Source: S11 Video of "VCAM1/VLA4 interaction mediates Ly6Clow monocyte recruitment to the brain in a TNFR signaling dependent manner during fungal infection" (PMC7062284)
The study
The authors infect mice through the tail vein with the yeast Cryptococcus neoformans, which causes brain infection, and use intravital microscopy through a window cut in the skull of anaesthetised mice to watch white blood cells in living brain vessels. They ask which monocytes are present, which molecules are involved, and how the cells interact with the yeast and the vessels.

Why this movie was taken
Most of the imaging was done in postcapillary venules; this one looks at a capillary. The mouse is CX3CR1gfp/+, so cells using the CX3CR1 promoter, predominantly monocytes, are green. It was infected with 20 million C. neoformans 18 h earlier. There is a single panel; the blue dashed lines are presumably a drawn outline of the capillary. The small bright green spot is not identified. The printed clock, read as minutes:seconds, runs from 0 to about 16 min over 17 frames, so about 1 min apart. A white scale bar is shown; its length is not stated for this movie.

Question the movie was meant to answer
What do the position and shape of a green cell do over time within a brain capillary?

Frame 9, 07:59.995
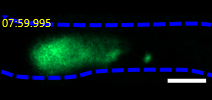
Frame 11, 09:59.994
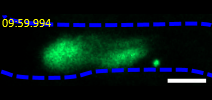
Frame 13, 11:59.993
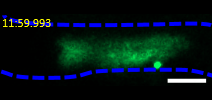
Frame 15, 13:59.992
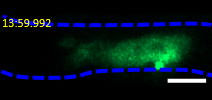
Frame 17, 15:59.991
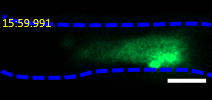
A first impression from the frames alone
A GFP-rich patch forms beside the small body and stays there while the leading tip stalls. Seen: before 12 min the brighter part of the leading lobe moves forward with the cell. By about 13 min a new bright region appears slightly ahead of the small body. It stays at nearly the same place along the vessel through 16 min, brightens strongly, and is joined to the body by a bright bridge from 14 min. The tip does not gain ground over the same period, although the rear signal keeps moving up. Known: phagocytes can thicken cytoplasm and reorganise actin where they touch a target, and patrolling monocytes can take up particles from capillary walls. Inference: the cell may be responding to the body, through adhesion, a tether or the start of uptake, and not simply passing it. Alternatives are cytoplasm piling up because the front stopped for another reason, or that part of the lobe coming into focus. One encounter cannot separate cause from coincidence.

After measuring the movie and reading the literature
Crawling monocyte brightens and slows beside small particle
In one white blood cell filmed once in a mouse brain capillary, a bright green patch appears next to a small speck as the cell's front slows down, but the film cannot show that the speck caused either change.

What cannot be tested comes first: there is 1 cell, 1 body and 1 encounter, in one focal plane and one colour. No repeat, body-free capillary or depth series exists here, so cause is untested.

A green monocyte crawls past a small bright body of unknown identity in a brain capillary. The first reader saw a GFP-rich patch form beside the body while the tip stalled.

The patch is there. In a fixed window just ahead of the body, mean GFP rises 61, 127, 198, 209, 220 over frames 13-17, the last three being lower bounds from clipping; the upper half of the same lobe goes 62 to 84. It is not the earlier streak sliding along: the brightest front region jumps from x 135 to 164 between frames 13 and 14, with the old streak still visible. Glare from the body and drift do not explain it. The tip slows from 25 and 11 to 0-3 px/min, and signal joins patch to body from frames 14-15. One correction: the upper edge, away from the body, stops, but the lower edge beside it still gains 8-11 px, in all 10 settings tried.

The causal reading is weaker. That order is the opposite of a simple tether. The cell was as dense elsewhere, in frames 1-3 and 7-11, and already had a bright lower-side band before reaching the body. Its rear is emptying. Gathering of the cell's bulk into its front is therefore my leading account, at about 40%.

Measurements also count against that account. Density does not follow speed (rho -0.26, p 0.34), and losses elsewhere cover at most 62% of the gain at the front after frame 14. Fine contrast in the lobe rises and the body itself dims and brightens before contact, so a local focus change stands at about 25%. A response to the body is also about 25%: position, timing, bridge and late lengthening of the body fit, but no engulfment is seen.

In 0 of 4 other movies was a matching encounter seen in the sampled frames. The paper uses S11 only for slow, rod-shaped crawling; Fig 6D shows fixed capillary monocytes near, attached to and engulfing yeast. Live scavenging of wall-attached beads is published for kidney capillaries. What would be left as new is a single subcellular event. Z-stacks of many passages, with a labelled target and body-free controls, would decide.

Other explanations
1) Response to the body - adhesion, tether or early uptake (about 25%). FOR: place and time; optical bridge from frames 14-15; body axis ratio 1.22, 1.35, 1.67 and centroid x 158.8, 158.7, 155.6 in frames 15-17 (clipped and touching the patch, so weak). AGAINST: no engulfment or enclosing cup seen; patch peak is ahead of the body; body's side of the front stops last, not first; 1 encounter.

2) Focus or depth change (about 25%). FOR: body dims to 97 by frame 8 and is saturated again by 12-13, largely before contact; front edge width 21 px at frame 13, 11-15 px after; fine contrast in the lobe rises; signal gain not balanced by loss. AGAINST: patch rises far more than the lobe above it, and the rear keeps fading; a tilt in depth could do both.

3) Body is a fragment or process of this or another monocyte (about 5%). FOR: same single pseudocolour, which is uninformative. AGAINST: no link visible before frame 14.

4) Other, such as vessel narrowing or flow (about 5%): not tested, the outline is drawn and no vessel dye is shown.

Body identity unknown: about 6-8 px, 1.5-2 um if the bar is 10 um, small for a whole yeast. GFP yeast existed in the study but is not stated for S11.

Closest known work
Nearest: PMC3898614 (opened), Ly6Clow monocytes crawl in kidney capillaries and scavenge 0.2 and 2 um beads attached to capillary endothelium. Same: capillary, crawling CX3CR1-GFP cell, micrometre-sized target. Differs: labelled target, uptake shown, kidney. Left as new: only a local bright patch with a slowed front beside an unidentified body in a brain capillary, n = 1.

PMC8485030 (opened): review; patrolling monocytes crawl slowly and confined at particles and damage; track level, no subcellular patch.

PMC7062284 Fig 6D (opened): fixed capillary monocytes attaching to and engulfing yeast.

PMC6734394 (opened): neutrophils engulf and expel C. neoformans in brain vessels.

PMC5821889 (opened): monocytes and T cells in glomerular capillaries; no comparable event in the passages read.

PMC7948798 (not opened, search abstract): phagocytic cups and sinking uptake in macrophages.

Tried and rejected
Body glare as source of the patch: rejected. Frame drift: rejected for frames 15-17. Uniform gain or focus change as the whole cause: rejected. Old streak sliding forward: rejected. My own earlier argument that density simply accompanies slowness: not supported (rho -0.26, p 0.34) and withdrawn. My argument that rear emptying supplies the patch: only partly supported (at most 62% of the gain). Whole-cell speckle as a focus measure: uninformative (0.86-1.02). Automatic front-edge width before frame 12: invalid, it picks the rear lobe. Comparison movies: no matching encounter in sampled frames.

